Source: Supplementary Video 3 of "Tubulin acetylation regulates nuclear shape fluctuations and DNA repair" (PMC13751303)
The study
The authors damage DNA in cultured human RPE-1 cells (non-transformed retinal epithelial cells) with drugs or ionizing radiation, and test how microtubules and their acetylation relate to the nucleus, to the behaviour of DNA double-strand breaks and to repair.

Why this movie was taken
Radiation makes breaks at once, so break behaviour can be compared at known times. Live cells express 53BP1–RFP (grey); its bright foci mark double-strand breaks. Three panels, left to right, each show one nucleus after 2 Gy: (i) 2 h after irradiation; (ii) 8 h after; (iii) irradiated plus nocodazole, which depolymerizes microtubules. The caption gives 2 h for panel iii, but the related figure legend leaves its time point unclear (2 or 8 h). Spinning-disk confocal z-stacks, one every 30 s for 10 min (21 frames). The scale bar length is not stated for the movie; the related figure stills give 10 µm for their main bars.

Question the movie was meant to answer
How much do 53BP1 foci move within the nucleus over 10 min, and does this differ with time after irradiation or with nocodazole?

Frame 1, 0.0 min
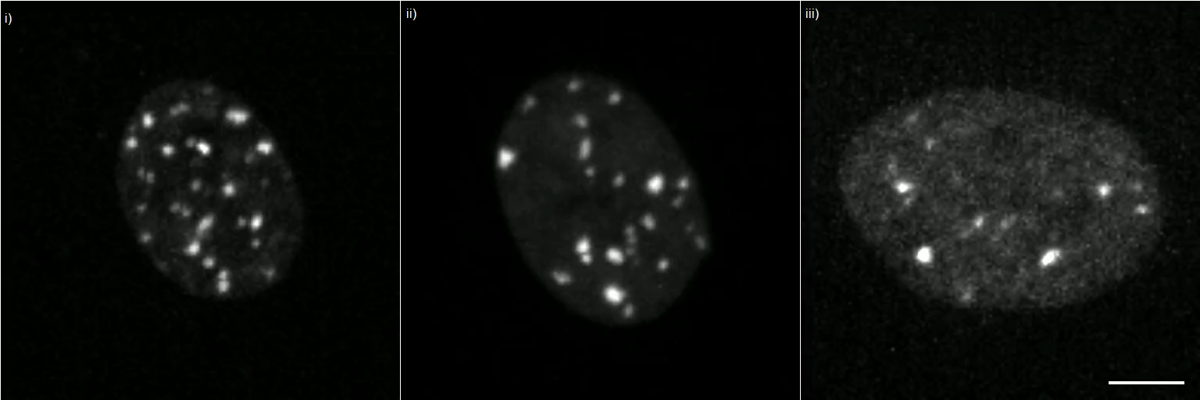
Each irradiated RPE-1 nucleus is holding a set of unrepaired or still-resolving double-strand breaks, each marked by 53BP1 gathered on the surrounding chromatin. From other work, ATM signalling through γH2AX, MDC1 and RNF8/RNF168 ubiquitylates histones near a break; 53BP1 binds that mark together with H4K20me2 (PMC6938671), limits end resection and favours end joining. A focus therefore reports a chromatin domain rather than the broken ends themselves. Microtubules, unlabelled here, lie in the cytoplasm; in other cells they and the LINC-complex proteins SUN1/2 promote the mobility of radiation-induced breaks (PMC12174318), so they could stir breaks they never touch. The movie asks whether that happens, and whether it depends on time after 2 Gy.

The 2 h nucleus carries roughly 30 foci spread throughout, and the 8 h nucleus about 24, many bright and compact, so plenty of breaks still appear marked then. The nocodazole nucleus has only a few strong foci plus several faint ones, above a relatively prominent diffuse pool of unbound 53BP1, though display scaling may exaggerate that pool. Its larger outline and fewer foci could reflect cell-to-cell variation, cell-cycle stage, 53BP1 expression, the uncertain time point or the drug; one nucleus cannot separate these. All three envelopes look smooth overall, and motion cannot yet be judged.

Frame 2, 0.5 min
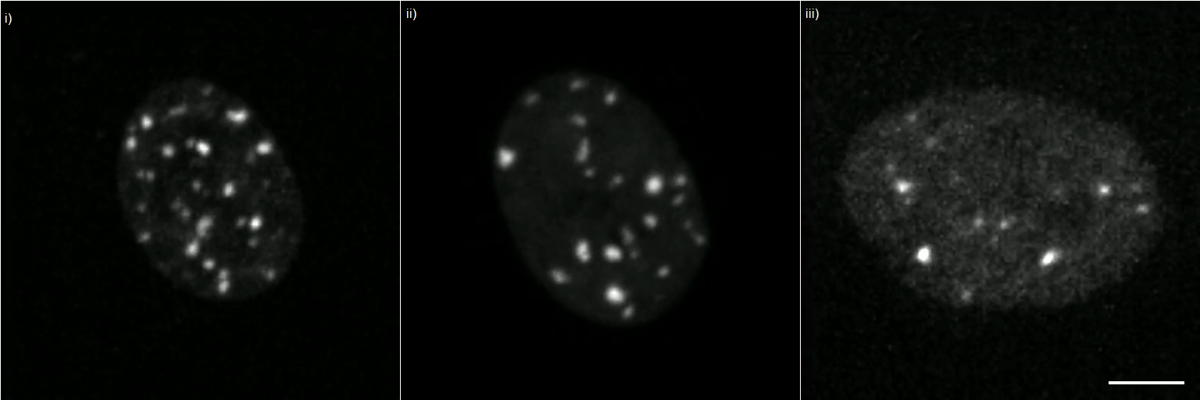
Over 30 s the damaged chromatin domains stay close to home in all three nuclei, as expected if each 53BP1-marked break is tethered within its chromosome territory and only jiggles locally. In the 2 h nucleus almost every focus can be matched to its earlier position, and the overall pattern is preserved. The 8 h nucleus shows slightly more rearrangement: several smaller foci near the upper and right edges shift by less than about a focus width, and not all in the same direction. That argues against pure drift of the nucleus and fits local chromatin motion or slight nuclear deformation, but one interval cannot establish a difference from 2 h.

In the nocodazole nucleus the strong foci barely move. Its weaker central foci change in relative brightness, but against the noisy diffuse 53BP1 pool this is not evidence of assembly or loss. No focus clearly fuses, splits or resolves.

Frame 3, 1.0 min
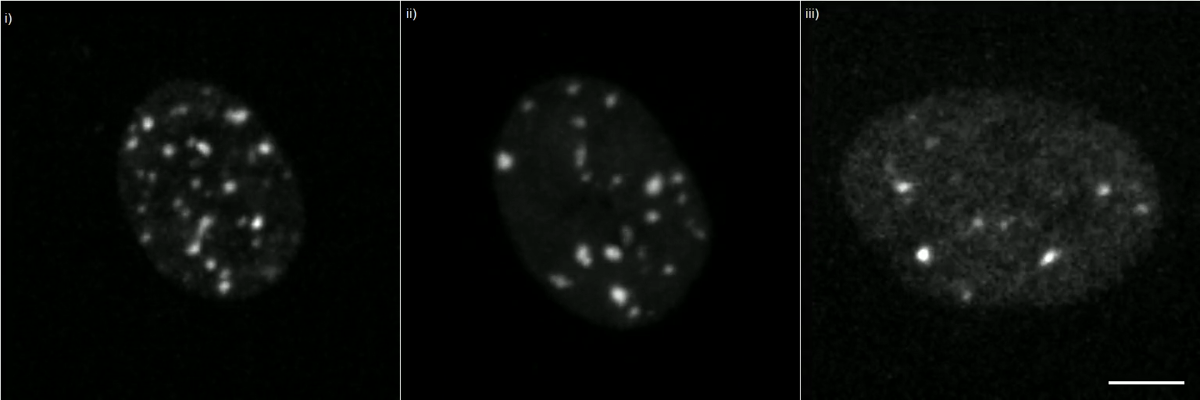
The 8 h nucleus appears to be turning slightly as a unit, carrying its breaks with it. Foci along its left side move down, those near its lower pole move right, several on its right flank move up, and central foci such as the large bright one shift little. Opposite motion on opposite sides fits a rotation of about 2° better than independent wandering of breaks. The first half-minute showed mixed shifts with no net turn, so whole-nucleus rotation is a new component, and it must be subtracted before judging mobility within chromatin. In other cultured cells, microtubules and dynein can turn nuclei through LINC complexes; that is a possible driver here, but it is not seen.

The 2 h nucleus keeps its pattern, though in its lower half the faint link between two neighbouring domains, already hinted at when the movie began, strengthens. They may be converging, or overlapping in depth. In the nocodazole nucleus the strong foci hold position, and dimming of a weak central focus is within its flicker.

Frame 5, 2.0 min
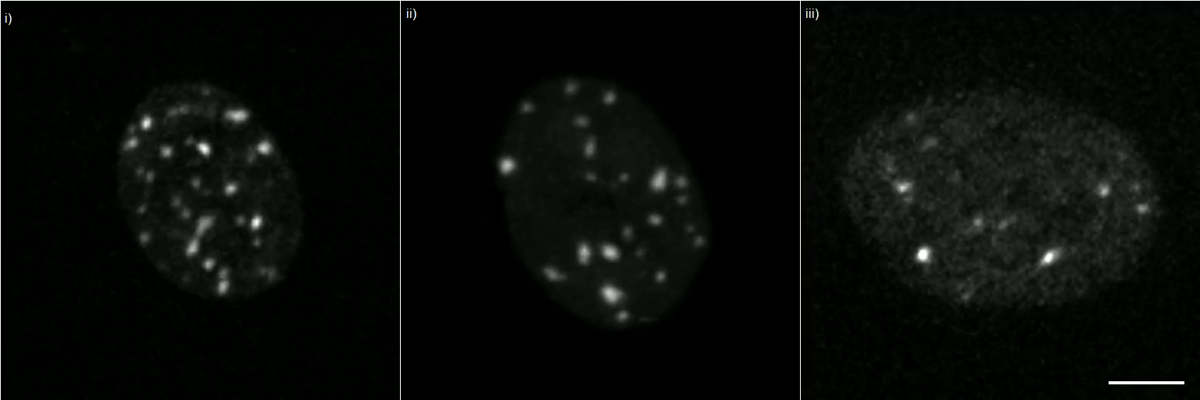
The 8 h nucleus is rocking back and forth, and some of its break domains also shift relative to their neighbours. Most foci in its lower half and right flank reverse the previous interval's sense: the right flank moves down, the lower pole moves left by about a focus width, and the lower-left domain climbs. Most of this occurs in the first 30 s. The earlier turn was therefore not the start of steady rotation. Nor is it purely rigid: the bright left-edge focus continues downward, the bright right-hand focus rises as its outer neighbour sinks, and the elongated upper central domain moves right while the one above it stays put. Local deformation or chromatin flow, perhaps from fluctuating cytoskeletal forces on the envelope, could explain this; tilt in depth could too.

The 2 h nucleus largely holds its pattern; the bridge between its paired domains weakens and then strengthens again, so either brief overlap or real contact remains possible. In the nocodazole nucleus strong foci stay put; a faint lower-edge focus dims, too near background to call loss.

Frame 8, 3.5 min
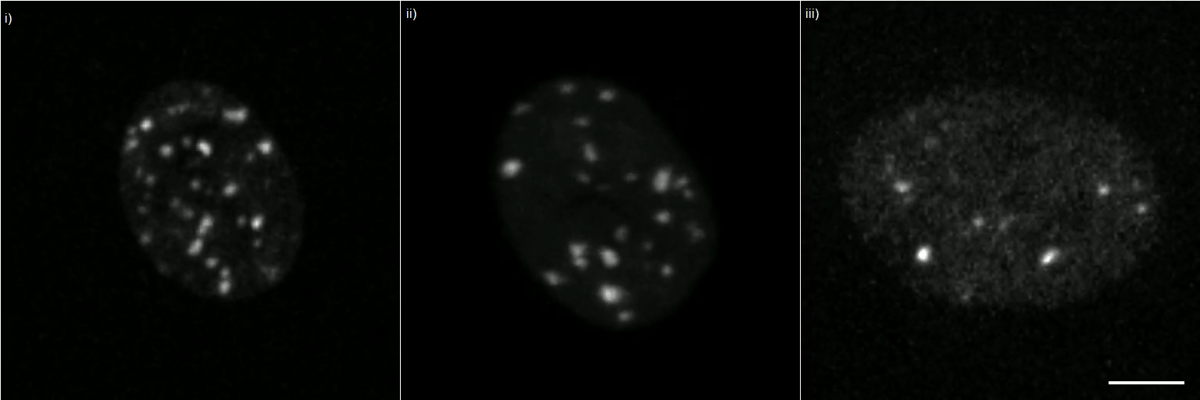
The 8 h nucleus turns again by about 3° up to 3.0 min, gives back about half of that by 3.5 min, and changes shape, carrying its break domains unevenly, so rigid rocking cannot explain everything. It broadens slightly: several right-flank foci move outward and some upper-left and lower-central foci move left, yet the bright left-edge focus ends farther inside the envelope. Beside the bright right-hand focus, two small domains close on each other by 3.0 min and stay close. An elongated focus in the lower half reopens into two touching lobes, mostly between 2.5 and 3.0 min. It already showed two lobes at the start, so it probably holds two neighbouring break domains that come in and out of overlap, though one deforming domain or a change in tilt could look the same. Fluctuating cytoskeletal forces remain a plausible, unseen cause.

In the 2 h nucleus the bridge between the paired domains thins by 2.5 min, leaving two adjacent foci; the contact was not stable fusion. Its wider pattern holds. The nocodazole nucleus again keeps its strong foci in place, and the faint lower-edge focus persists, so its dimming was not loss.

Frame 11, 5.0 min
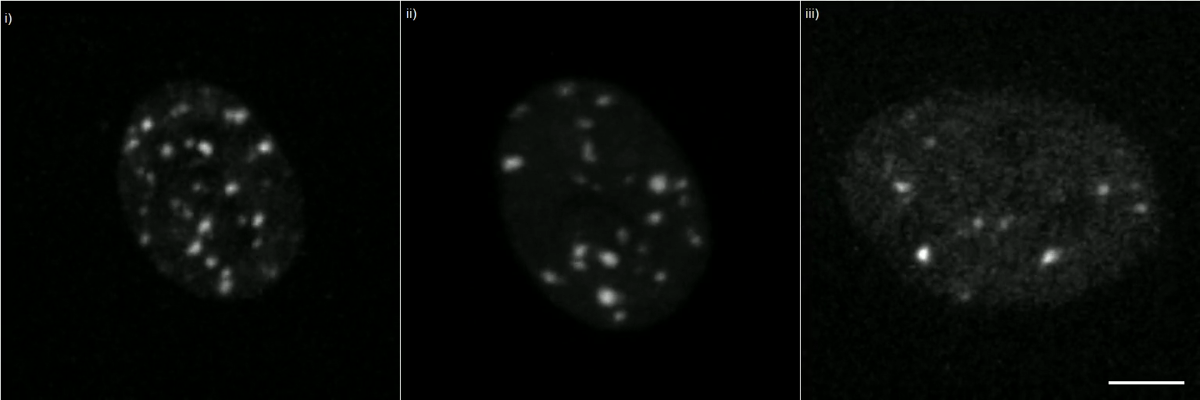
The 8 h nucleus is turning back slightly and drawing in its right flank, which again moves its break domains unequally. The bright left-edge focus rises while right-flank foci move down and inward, as in a small turn. The upper-pole foci, however, shift slightly left and down rather than right, and the right side of the nucleus narrows, so deformation contributes too. The motion is halting: right-flank foci move inward, partly recover at 4.5 min, then take their largest step by 5.0 min. Pushes and pulls on the envelope that wax and wane could produce this, but their source is unseen.

The two-lobed lower focus keeps both lobes, favouring two neighbouring domains, whereas the bright right-hand focus rounds up by 4.0 min, through compaction or a changed viewing angle.

Most domains in the 2 h nucleus stay within about a focus width of home. The nocodazole nucleus keeps its strong foci in place; a faint upper focus brightens, but not convincingly beyond flicker.

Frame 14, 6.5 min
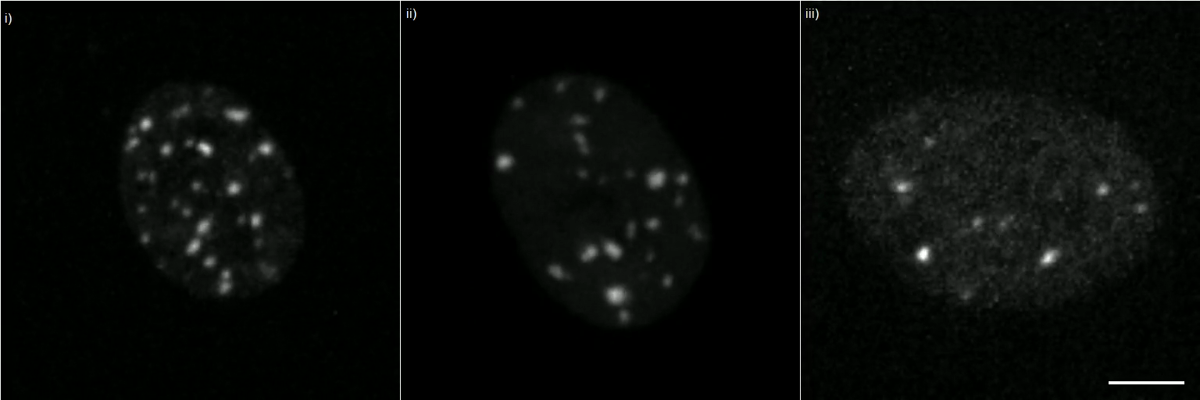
The 8 h nucleus carries its turn on until 6.0 min, then snaps back by 4–5° within 30 s, its largest coordinated step so far, and its break domains still do not move as one body. Right-flank foci first sink, then jump upward as upper foci shift left and lower foci right, which fits a whole-nucleus turn plus some upward drift. Yet the domain below the bright right-hand focus ends lower, widening the gap between them, while a smaller neighbour on its inner side comes closer. Rotation alone cannot do both, so local chromatin deformation or tilt must contribute. Such abrupt reversals would suit intermittent forces on the envelope, with microtubules only a candidate.

The two-lobed lower focus closes into one oblique, elongated focus by 5.5 min and nears its bright neighbour. It could be two domains converging or overlapping in projection; fusion is not established.

The 2 h nucleus largely keeps its pattern. In the nocodazole nucleus strong foci hold position; the faint upper focus fades and returns, confirming flicker.

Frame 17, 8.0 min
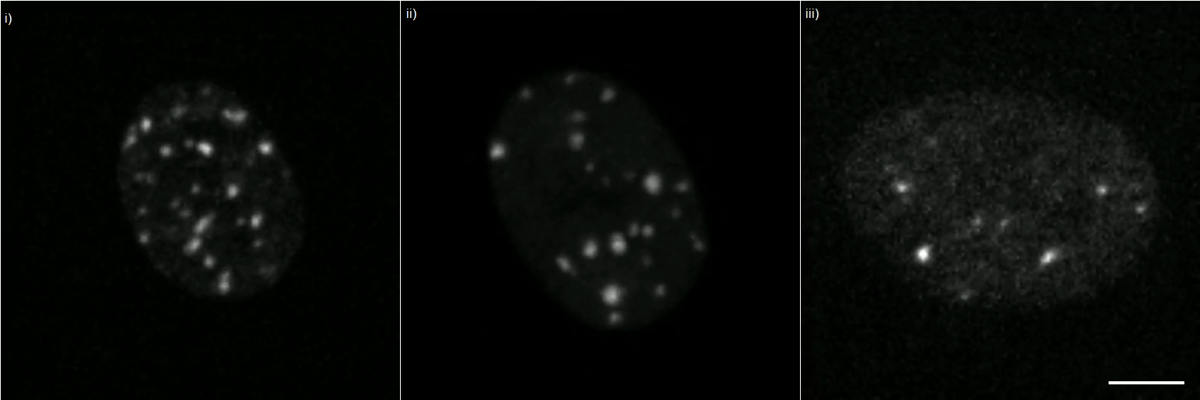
The 8 h nucleus turns back the other way, carrying its break domains through another haltingly reversed rock. Left-edge and lower-left foci rise, upper-pole foci shift right, right-flank foci sink and lower-pole foci move left. Much of this comes by 7.0 min; the lower-pole foci swing back at 7.5 min, then move left again, so the turning force, if there is one, waxes and wanes.

Relative motion continues beneath the turn. Two small domains inside the right flank draw together after 7.0 min without merging. The two-lobed upper central focus becomes one rounded focus between 7.0 and 8.0 min, through convergence, compaction or overlap in depth. The oblique lower focus and its bright neighbour move slightly apart, weakening the idea that they were converging to fuse.

The 2 h nucleus keeps its overall pattern, although its lower-pole pair blends by 8.0 min and the once-bridged pair looks closely joined again. The nocodazole nucleus still holds its strong foci nearly fixed, but because its time point is uncertain, it is unclear which untreated nucleus is its control, and the drug's role remains unresolved.

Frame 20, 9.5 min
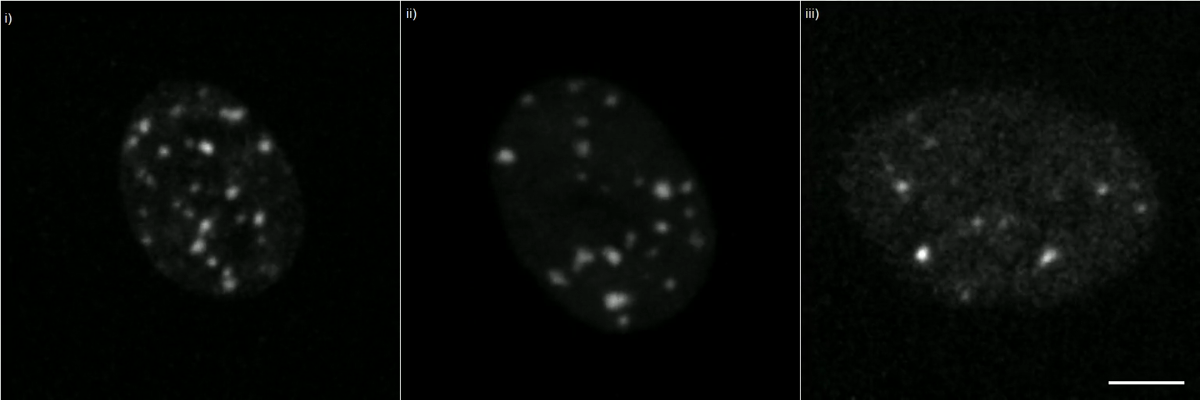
The 8 h nucleus rocks back again as it drifts slightly, while chromatin inside it shears enough to pull recently neighbouring break domains apart. The left-edge focus sinks, the lower pole shifts right and the lower-right focus rises, mostly by 8.5 to 9.0 min, as in a small turn that is largely undone by 9.5 min. Yet the lower-left foci move left and down, and the two small domains inside the right flank, which had been converging, separate to more than twice their spacing, fastest in the first 30 s. Rigid rotation cannot do that, so their approach was reversible and not a step to clustering.

From 9.0 min, the once two-lobed lower focus grows a tail on its lower-left side, as its second lobe begins to reappear, and the bright lower-pole focus grows a side lobe. These are probably neighbours coming out of overlap or stretched domains; new damage need not be invoked.

In the 2 h nucleus, the lower-pole and once-bridged pairs resolve again, so their blending was transient. This nucleus also turns by about 1°, its first clear turn, so it is quieter than the 8 h nucleus but not motionless. The nocodazole nucleus keeps its strong foci fixed.

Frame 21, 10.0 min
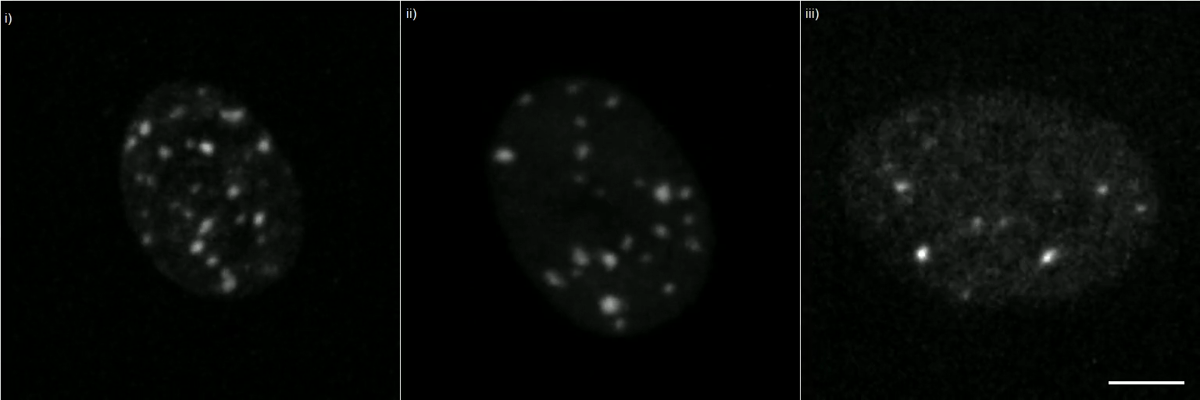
The 8 h nucleus finishes by continuing its return turn, carrying most of its break domains with it. Right-flank foci sink and the lower pole shifts left and down, while the left-edge focus stays almost in place, as in a small turn combined with downward drift. The tail of the two-lobed lower focus separates as a faint focus of its own, supporting two neighbouring domains, while the lower-pole focus loses its side lobe and rounds up. That lobe was therefore transient, through deformation or overlap in depth.

In the 2 h nucleus the lower-pole pair blends again within a stable pattern. The nocodazole nucleus keeps its strong foci fixed.

Over 10 min, breaks move most in the 8 h nucleus, in steps about three times those at 2 h, through reversible rocking, deformation and some local chromatin motion. Foci and unbound 53BP1 dim together in all three nuclei, as bleaching would do, so there is no clear repair, and no lasting clustering. Microtubule forces on the envelope could drive the motion, but remain unseen. If the nocodazole nucleus is at 2 h, its fair comparison is the similarly quiet 2 h nucleus, so these three cells alone cannot show the drug suppresses mobility.

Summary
Ionizing radiation breaks DNA, and 53BP1 gathers on the modified chromatin around each break, so each focus reports a damaged domain. From other work, microtubules and the LINC-complex proteins SUN1/2 promote the mobility of radiation-induced breaks (PMC12174318). The breaks can therefore move with the nucleus, with deforming chromatin, or on their own.

The 2 h nucleus kept a stable pattern of roughly 30 foci throughout, apart from a turn of about 1° after 8.0 min. A few close pairs blended and separated, including a pair whose faint bridge was strongest from 1.0 to 2.0 min and thinned by 2.5 min.

The 8 h nucleus, with about 24 foci, rocked back and forth by a few degrees from 1.0 to 10.0 min, with halting reversals and no steady rotation; its largest turn, 4–5°, came between 6.0 and 6.5 min. Its foci also shifted relative to each other as the nucleus changed shape, notably from 2.0 to 3.5 min and from 8.0 to 9.5 min.

The nocodazole nucleus held its few strong foci almost fixed, while its faint foci flickered. No nucleus showed convincing break resolution or lasting clustering; foci and unbound 53BP1 dimmed together, as bleaching would do.

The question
Partly. Foci stayed near their starting positions in the 2 h and nocodazole nuclei, typically within half a focus width, but moved by about a focus width or more in the 8 h nucleus, where the typical 30 s step was about three times that at 2 h; compare 0.0, 5.0, 8.0 and 10.0 min. The left-edge focus shows this well between 5.0 and 8.0 min. Much of that motion belongs to the whole nucleus, but changing spacing between foci shows deformation, local chromatin motion or tilt as well.

The movie suggests greater mobility at 8 h, from one nucleus per condition. It cannot show that nocodazole suppresses motion: the caption's 2 h time makes the quiet 2 h nucleus its control, and the time point is uncertain. In the same paper's cisplatin movie, where treatment times match, foci in the nocodazole nucleus stepped about half as far as in the control, which fits a microtubule role but is again one nucleus each. Microtubules are not visible.

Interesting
1. The 8 h nucleus rocks rather than turning steadily. Intermittent, opposing forces on the envelope could do this; drift and tilt may contribute. I am fairly confident of the rocking, not its cause. Image microtubules and a lamina marker with 53BP1, then disrupt LINC complexes or dynein and measure motion before and after registering the nucleus.

2. Break domains meet and part. In the 8 h nucleus, two small right-flank domains approached by 8.0 min and separated by 9.5 min, and a lower focus opened into two lobes at 3.0 to 5.0 min, closed, and opened again by 10.0 min; pairs in the 2 h nucleus also blended reversibly. Such contacts could let broken ends meet without committing to clustering. Confidence is moderate, because overlap in depth can mimic contact. Faster three-dimensional tracking and two-colour tagged break sites would test it.

3. The nocodazole nucleus has few strong foci over a prominent diffuse 53BP1 pool. Less recruitment, fewer breaks, cell-cycle stage or reporter level could explain this; confidence is low, as display scaling may contribute. Compare matched cells for γH2AX, total 53BP1 and cell-cycle markers.

